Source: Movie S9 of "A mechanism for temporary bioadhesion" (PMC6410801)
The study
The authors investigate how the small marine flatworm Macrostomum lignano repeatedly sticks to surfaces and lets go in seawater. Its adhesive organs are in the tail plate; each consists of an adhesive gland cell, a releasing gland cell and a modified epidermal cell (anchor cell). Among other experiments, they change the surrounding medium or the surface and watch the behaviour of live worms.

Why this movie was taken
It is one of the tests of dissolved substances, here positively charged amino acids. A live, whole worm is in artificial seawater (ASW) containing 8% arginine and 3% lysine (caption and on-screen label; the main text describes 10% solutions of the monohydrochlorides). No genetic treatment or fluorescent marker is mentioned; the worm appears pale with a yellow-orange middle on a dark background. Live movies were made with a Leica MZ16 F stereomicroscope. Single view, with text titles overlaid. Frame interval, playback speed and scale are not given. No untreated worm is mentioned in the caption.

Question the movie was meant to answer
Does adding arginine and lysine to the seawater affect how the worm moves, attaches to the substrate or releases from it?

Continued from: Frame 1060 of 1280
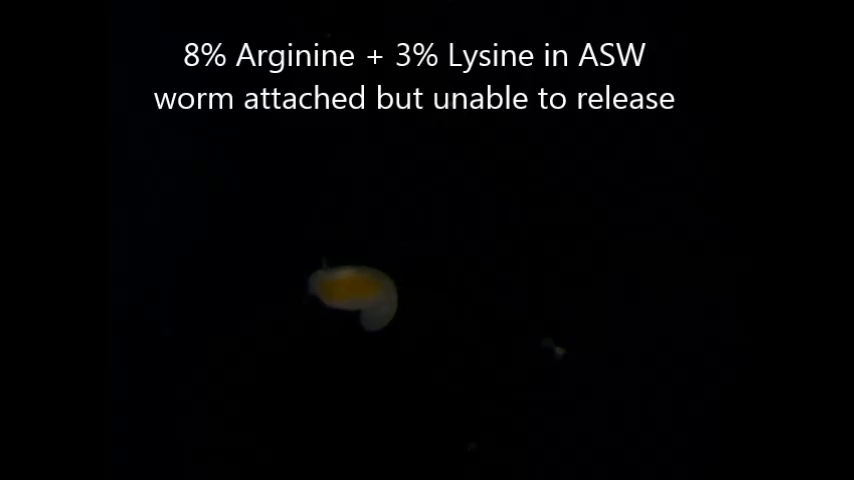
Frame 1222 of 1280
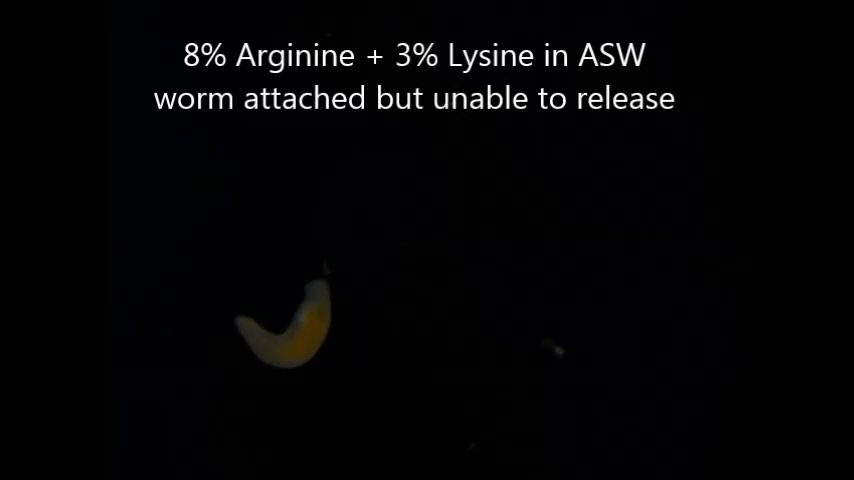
The worm rolls over while its rear is tucked at the anchorage, then extends again with its tail plate in the old place. As the trunk pivots around the rear with the head still curled, the dense pale mass beside the gut disappears from the flank where it has sat all along, and a similar mass shows on the opposite flank. The body has probably turned about its long axis, though a paired organ coming into view could contribute. The bend then opens and the narrow, square-ended plate reappears, so it was probably tucked under the trunk before.

The head later shortens briefly into a rounded bulge and stretches out again, bending toward the same side, while the gut and tail hardly move. Longitudinal muscles can evidently act in the front alone, which argues against a generalised spasm.

Across the recording so far the worm moves vigorously and is never seen to leave. That fits the authors' idea of cations neutralising the releasing molecule, though failed secretion would look the same. Because the plate was out of sight during the roll, a brief release and re-grip at the same spot cannot be strictly excluded; a twisted tail stalk on an unbroken bond is the simpler reading.

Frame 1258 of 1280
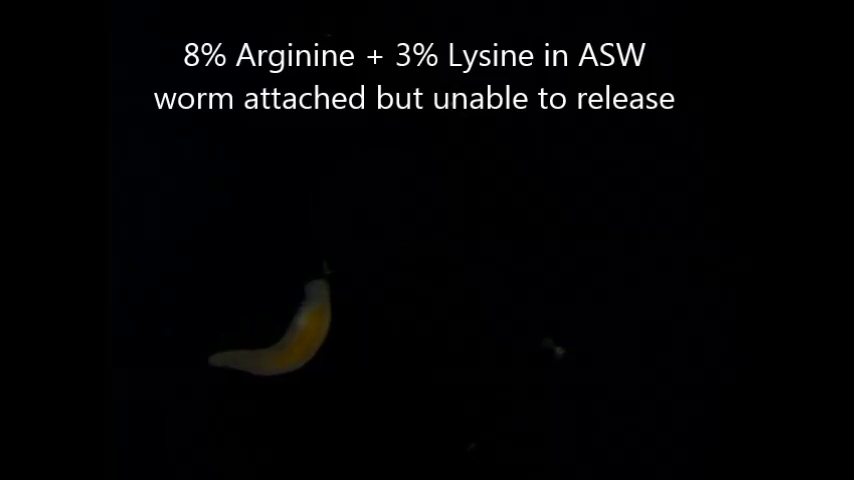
The worm opens its bend from the head backward while its tail stays anchored. After a brief near-pause, the head tip turns outward first, giving the front a shallow S-shape. The rest of the front then straightens and swings away from the tail, and the gut follows last, becoming slightly longer and narrower. This order probably reflects longitudinal muscles shortening on the outer flank near the head as those on the inner flank relax, with circular muscles lengthening the trunk. Head cilia may also pull the front along the substrate, but ciliary beating cannot be resolved.

The tail plate neither slides nor noticeably turns, and the body remains curved, so this reach probably loads the bond only lightly. It confirms continued attachment but adds little to the evidence for failed release, which rests mainly on the earlier straight reaches and swings. Coordinated steering this late in the recording does, however, weigh further against general paralysis as the reason the worm stays put.

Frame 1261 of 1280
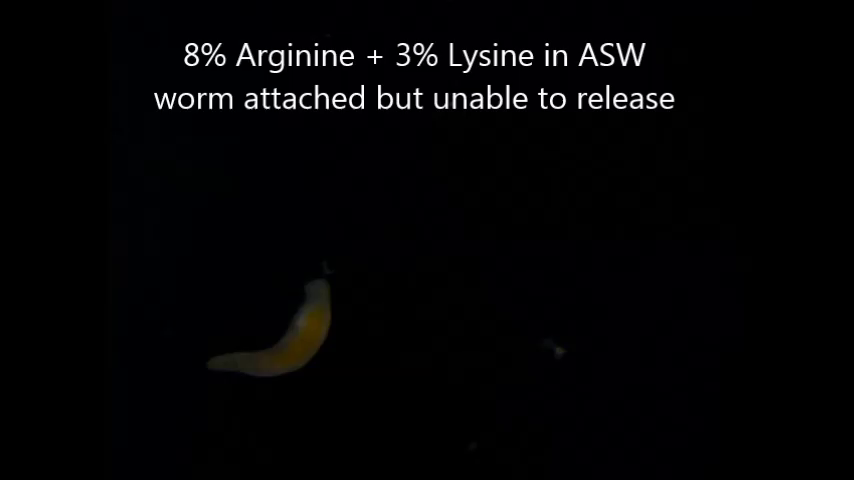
The worm is still held by its tail, with the square-ended tail plate in the same place and the gut and trunk almost unchanged in shape. At most the head tip has moved slightly further outward, continuing the slow straightening of the front.

Over so few frames the posture is a loose curve that pulls little on the bond, so this interval adds no new test of release. Whether the block is reversible also stays open. If the worm freed itself soon after return to plain seawater, lasting damage to the releasing gland would be less likely, and masking of its secretion by the cations would remain plausible. Reversible inhibition of secretion would still have to be excluded separately.

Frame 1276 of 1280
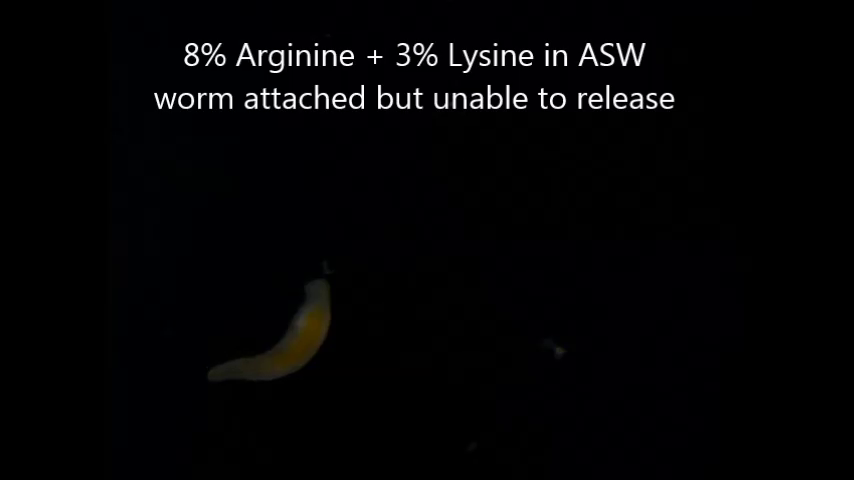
The worm keeps opening its bend, steering its front end away from its tail while the tail plate holds the same spot. The front, which had pointed out sideways from the trunk, turns steadily toward the line leading away from the tail, but the body is still clearly curved. The gut shifts little, and the region just in front of the tail barely moves. Longitudinal muscles on the outer flank of the front are probably shortening while those on the inner flank relax, so neuromuscular control persists to the end of the recording.

This gentle turn loads the bond little and does not add a release attempt. What the whole recording does suggest is an asymmetry: the attached glue tolerates these cations, whereas letting go apparently does not. In the authors' model, that could mean many cooperative contacts hold Mlig-ap1 to the glycocalyx, while the secreted releasing molecule is more easily neutralised. One worm without a control cannot separate that from screening, osmotic or pH effects on the releasing gland.

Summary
*Macrostomum lignano* grips with tail-plate organs. In the authors' model, Mlig-ap2 binds the substrate and Mlig-ap1 joins it to the anchor cell's glycocalyx, until a negatively charged secretion from the releasing gland competes for Mlig-ap1. Here arginine and lysine surround the worm. Times are frame numbers, since no interval is given.

Only the title shows until about frame 76, and the worm appears, extended, by frame 82. It contracts toward its tail in two steps, front first (about 136–148) and trunk second (about 172–195), then curls and re-extends by 418. By 577 its front has swept from one side of the tail to the other. It reaches out straight and recoils between 577 and 736, swings round the anchor by 901, and contracts again by 1060, when the plate is hidden. Around 1110–1130 the body probably rolls about its long axis. The plate then reappears in the same place, and the worm is still steering its head at 1276. Body-wall muscle probably drives these movements, with possible help from cilia. The tail is never seen to leave its anchorage.

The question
The movie answers this partly. Body movement persists: the worm bends, contracts and re-extends throughout frames 97–1276, although free gliding is never seen and normal speed cannot be judged. Attachment holds through contraction (97–259), sideways sweeps (418–577, 736–901) and the straight reach (577–736). Release is never seen, which supports the authors' label, "attached but unable to release". In the study's phenoxypropanol movie (S8) a tail visibly leaves its spot, so a release would be recognisable in such recordings. However, an unwilling worm would look similar, and new attachment in this medium is not tested. One worm without a matched control cannot separate neutralised releasing secretion from failed secretion, charge screening, or osmotic or pH stress.

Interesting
First, the tail turns through roughly a right angle without leaving its spot (compare 901 and 1276), and the dense pale mass changes flank at about 1110–1130 as the trunk probably rolls. Perhaps only a few organs hold, or the glue or tail stalk twists. Part of the turn happens while the plate is hidden, so a brief release and re-grip there is not strictly excluded. I am fairly sure of the turn and the change of flank but not their cause. High-magnification imaging through the substrate, then lectin or antibody staining of footprints, could count the bonds and show whether one footprint or two remain.

Second, the worm contracts strongly three times (97–259, 577–736, 901–1060), re-extending after each. These could be escape attempts or irritation. An attached control worm worked with a pipette (S2) also contracts and re-extends, so contraction is not peculiar to this medium. The contractions are clear, their purpose is not. Comparing attached worms, unattached worms and adhesion-deficient Mlig-ap1 knockdowns in this medium and in an osmolarity- and pH-matched neutral solute would help.

Third, between about 1170 and 1222 the head shortens and re-extends while gut and tail hardly move, and in the first contraction the front shortens before the trunk. Both suggest regional muscle control and argue against general spasm. I am moderately confident. Calcium imaging of body-wall muscle during attachment could test whether tail muscles also attempt to peel the plate away.

